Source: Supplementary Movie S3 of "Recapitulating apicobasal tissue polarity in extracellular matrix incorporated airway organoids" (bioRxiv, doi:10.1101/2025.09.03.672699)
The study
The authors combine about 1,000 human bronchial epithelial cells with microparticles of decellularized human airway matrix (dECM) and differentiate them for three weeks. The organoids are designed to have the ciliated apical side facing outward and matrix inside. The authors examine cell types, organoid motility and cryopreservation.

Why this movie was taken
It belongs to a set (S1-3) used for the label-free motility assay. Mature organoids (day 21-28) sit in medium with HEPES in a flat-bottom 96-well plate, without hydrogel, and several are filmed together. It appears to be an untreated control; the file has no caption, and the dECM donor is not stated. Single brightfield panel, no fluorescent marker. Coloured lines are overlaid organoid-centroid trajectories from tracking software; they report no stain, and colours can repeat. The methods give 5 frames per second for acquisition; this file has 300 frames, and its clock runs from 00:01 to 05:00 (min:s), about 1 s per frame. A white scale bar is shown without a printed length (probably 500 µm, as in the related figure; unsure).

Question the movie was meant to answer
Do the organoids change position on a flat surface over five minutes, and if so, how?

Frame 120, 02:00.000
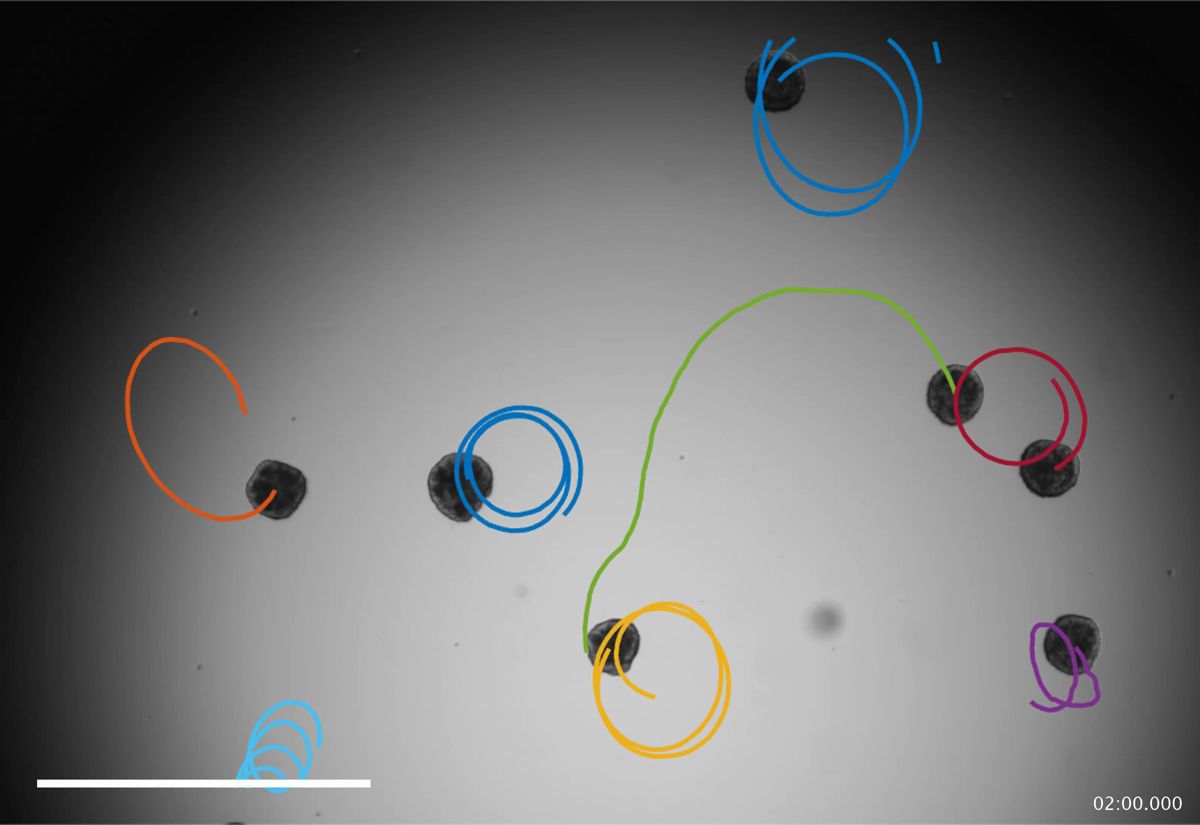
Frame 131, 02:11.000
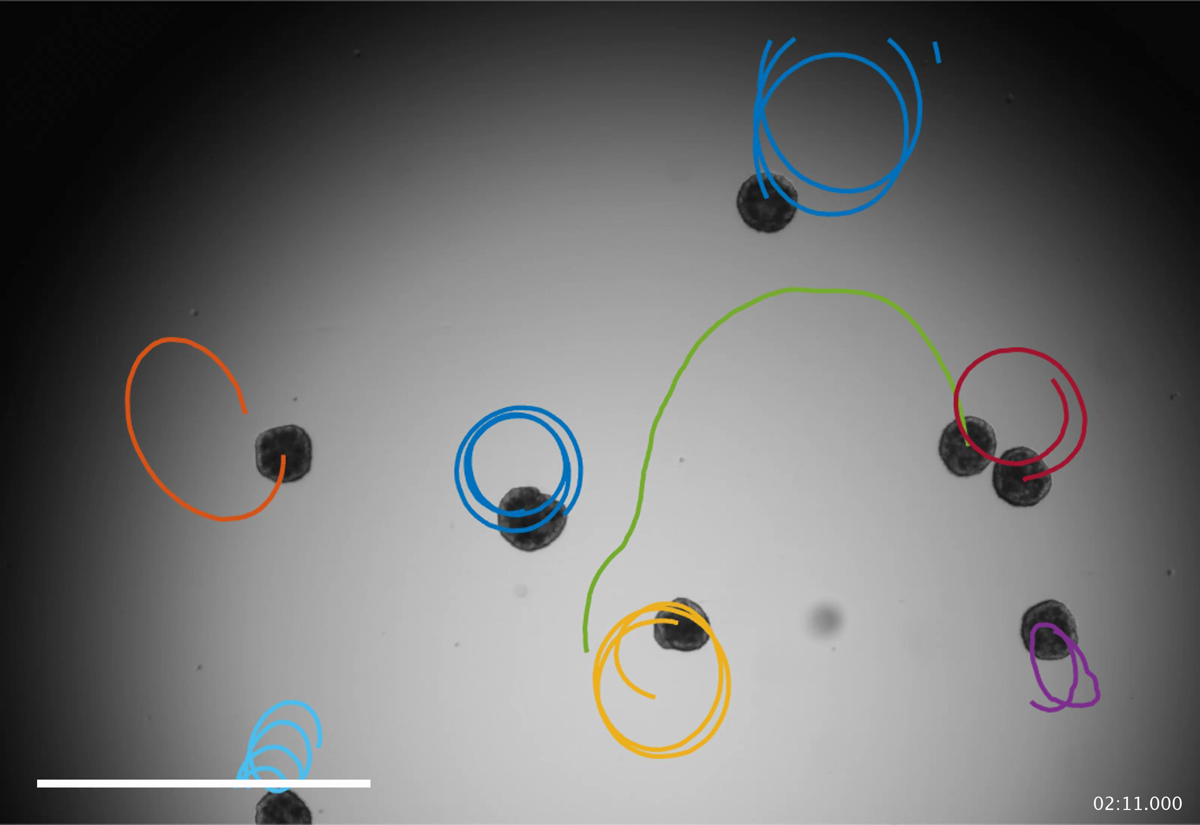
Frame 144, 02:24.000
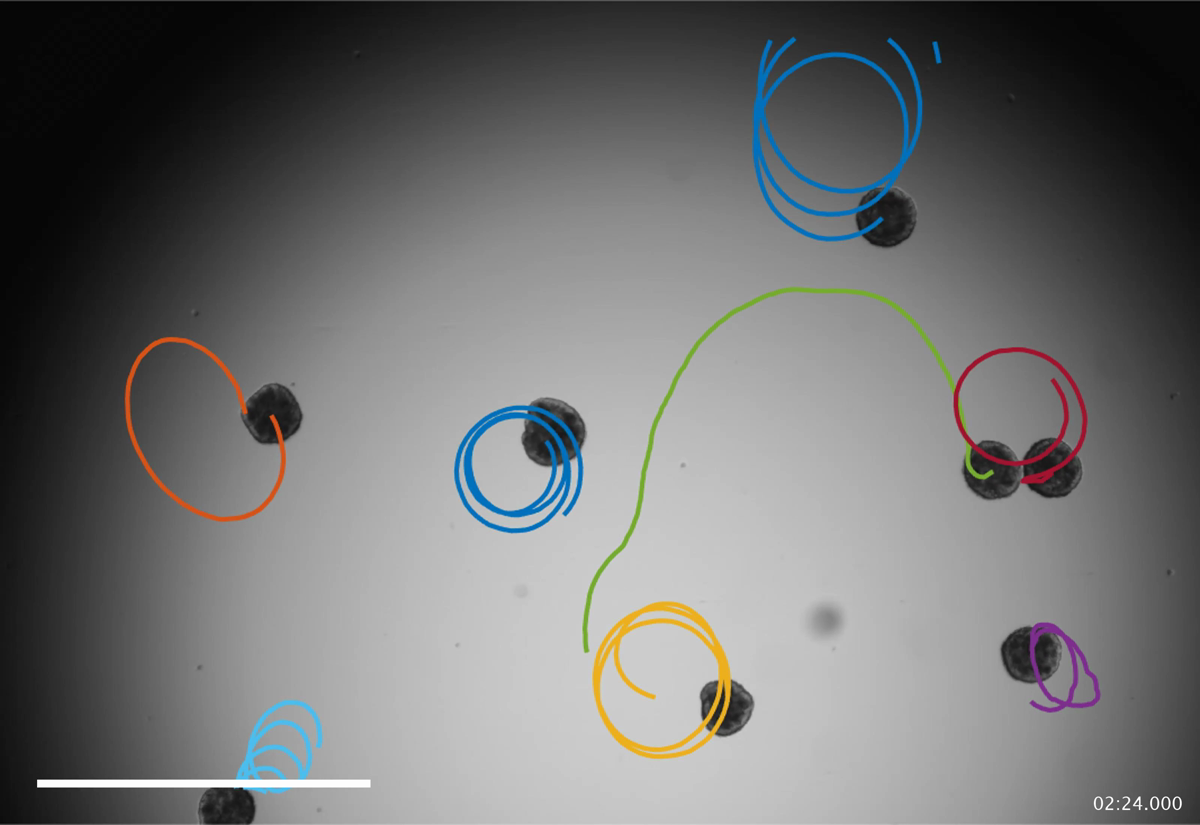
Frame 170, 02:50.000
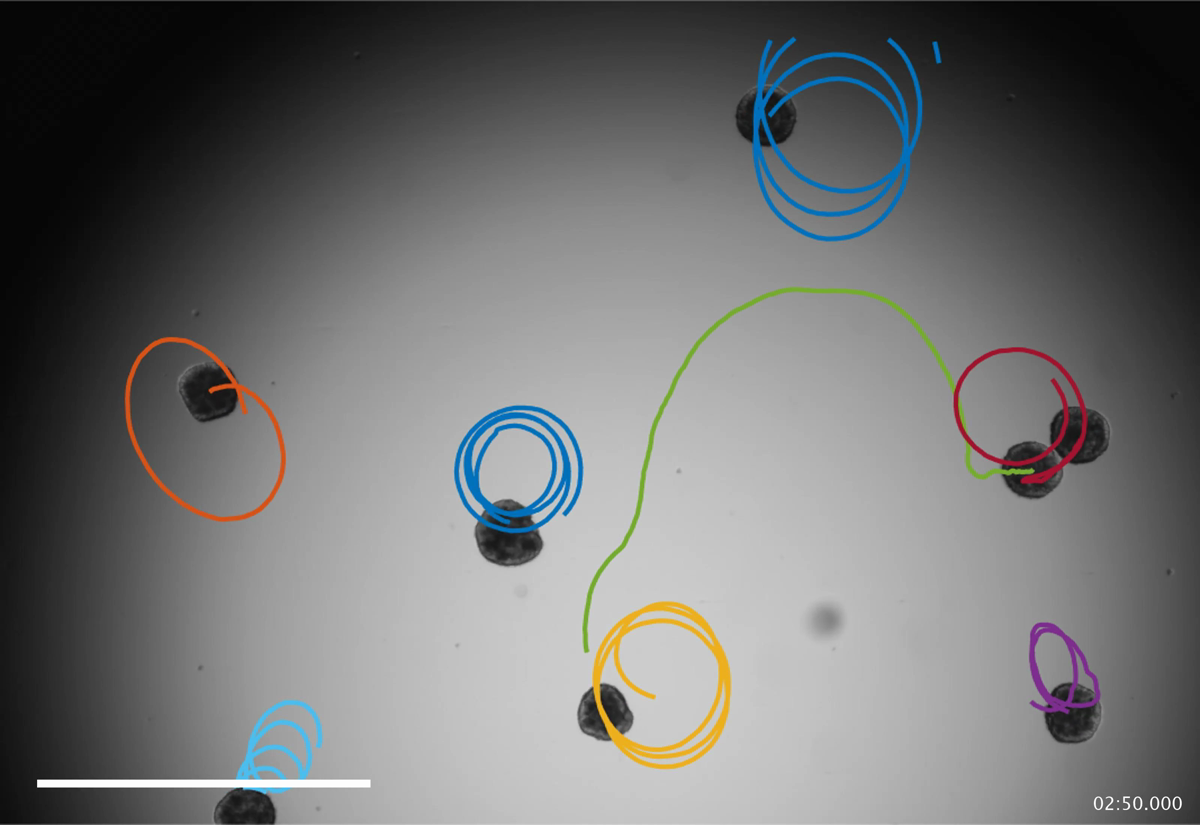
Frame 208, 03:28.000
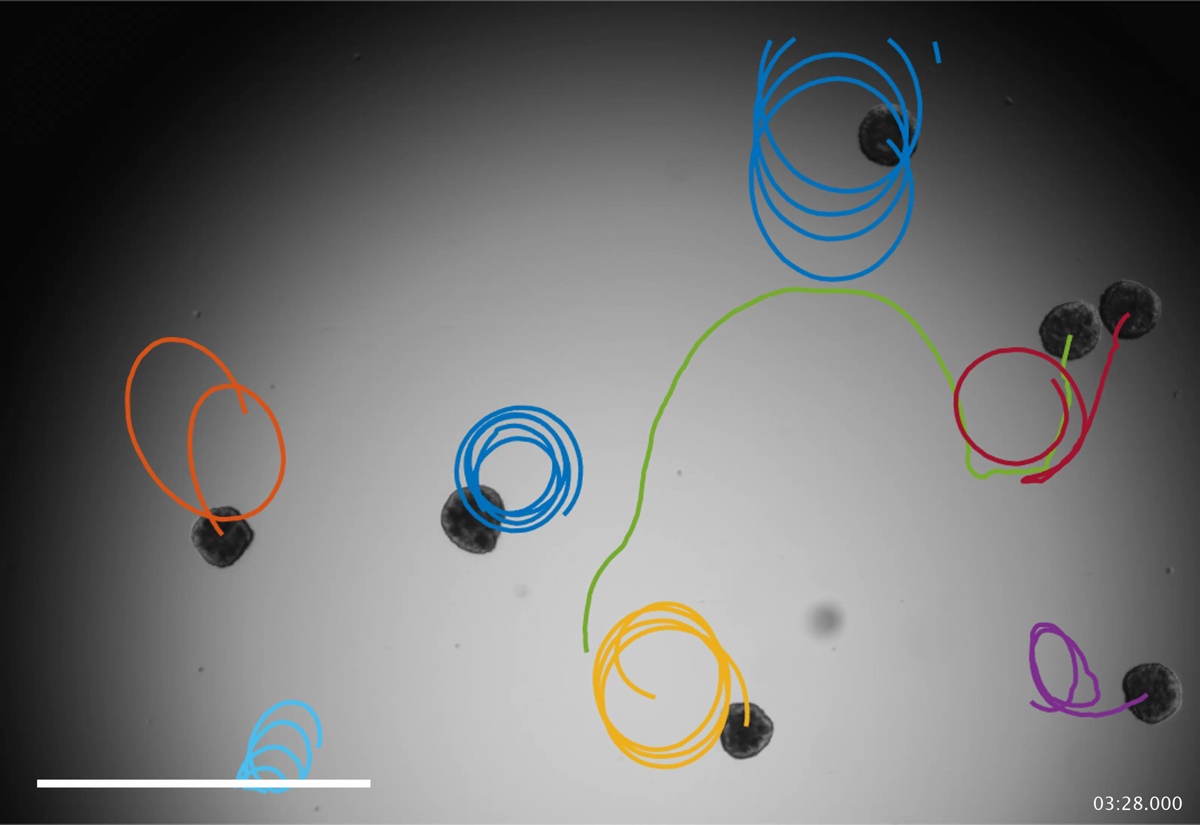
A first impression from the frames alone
Contact passes through backward rolling, locking and slip, as if through a weak, reversible clutch. Seen in the frames: after meeting, the round organoid first rolls counterclockwise against its own sense while its partner barely turns overall. The two then creep locked rim to rim, slip and part slightly near 03:11-03:26, and turn together again before leaving view. They travel slowly while locked and regain speed with the slip. Inference: mucus or entangled cilia could act as a yielding bond whose grip depends on how the two thrusts load it; purely hydrodynamic capture remains possible.

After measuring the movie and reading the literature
Colliding airway organoids lock and turn as one
In 4 of 4 lasting pairs, from four movies, human airway organoids that stayed in contact came to turn at one shared rate like a single rigid body; whether the contact also acts as a clutch that slips and grips again is not shown.

What fails first: the slip half of the clutch was not established. At 194-205 the S3 pair opened by about 4 px, but the round organoid's turn reads +42 or -59 deg over 176-206 depending on method, its visible face changed and track lines cover it. Tilt fits as well as slip. A lock-slip-relock sequence is proven in 0 of 4 lasting pairs; S7 offers one low-confidence candidate.

What holds: free organoids circle while spinning. Before meeting, round turned at -2.3 and red at -4.0 deg/s. At contact the round one reversed, turning 62-70 deg counterclockwise by frame 143, while red netted near zero after swinging about 17 deg each way. From 147 to 176 round, red and the line joining them turned +36, +42 and +37 deg. From 205 to 220 they again agreed, -63, -60 and -63, and still agreed at 284-298.

The lock repeats: 4 of 4 lasting pairs, in S3, S1, S6 and S7. In S6 the partners first spun in opposite senses, about -3.0 and +2.3 deg/s, and ended at about -2 each. Two brief encounters did not lock: round-yellow at 57 px and one in S7, where touching is unproven. S2 had no contact in the frames viewed. These are small, unselected numbers, and 'lasting' is partly defined by the outcome.

Cause is untested. A mucus, ciliary or adhesive bond would explain the equal spins; flow and lubrication remain possible at about 20%. S6 is in the set assigned to EHNA, but residual motion prevents a conclusion about cilia. Goblet cells exist here; mucus at the gap was not seen.

Slow travel in lock 1 may reflect opposed thrusts: predicted 1.31, observed 1.39 px/s. The same model misses direction, rotation sign and later speeds. Speed rose at 176 together with about 17 deg of relative turn, which favours the first reader; S1 and S6 sped up with spins still matched, which does not.

The paper plots such paired tracks in Figs 5C and 6I and averages velocity, without comment in the passages read. AggreBots says mature ciliated spheroids repelled each other; Anthrobots fuse when crowded. Left as new: measured spin equalization in lasting contacts of mature organoids. Mucolytic, tracer beads and side views are needed.

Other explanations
1) Hydrodynamic capture or lubrication without a bond (about 20%). For: no view of the gap; flow not measured. Against (inference): it should not so readily equalize spins; S6 opposite spins converged and round-yellow stayed unequal.
2) The 'slip' is out-of-plane tilt plus overlay masking (about 50%). For: changed face, conflicting angles, lost centres. Against: about 4 px real widening and about 17 deg relative turn at 176-192.
3) Tracking artefact for the lock (under 3%): synthetic test, direct registration, four pairs.
4) Drift of medium or well curvature carrying both (under 10%, inference): neighbours keep circling separately, but flow was not measured.

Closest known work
PMC12467051 AggreBots (passages opened) is nearest. Same: human airway ciliated spheroids, pairs, translation and rotation measured. Differs: merging fully differentiated CiliaBots failed because beating cilia repelled them; stable pairs needed joining before cilia. New here: mature organoids in lasting contact with equalized spin, 4 of 4 lasting pairs. Their fig. S1 and movie S1 were not seen.
PMC10811512 Anthrobots (passages opened). Same: mature airway biobots self-aggregate and fuse into superbots when crowded. Differs: no spin or lock measurement in the passages read.
PMC12376695 (Anthrobot life cycle): search result only, not opened.
Volvox and starfish bound pairs: recalled leads; searches did not return them.

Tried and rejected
Earlier wording that speed rose 18 s before any slip: withdrawn, because about 17 deg of relative turn begins with the rise at 176. Separation of 70 px: interpolation. Peak spins of 7-11 deg/s near frame 141: noisy, net angles used. Thrust-superposition model: only lock-1 speed fits. S7 triple tracking failed twice, so the triple contact is unmeasured; the later pair was then tracked. Two batch runs printed nothing. S2: no contact in viewed frames. Scale left in pixels.

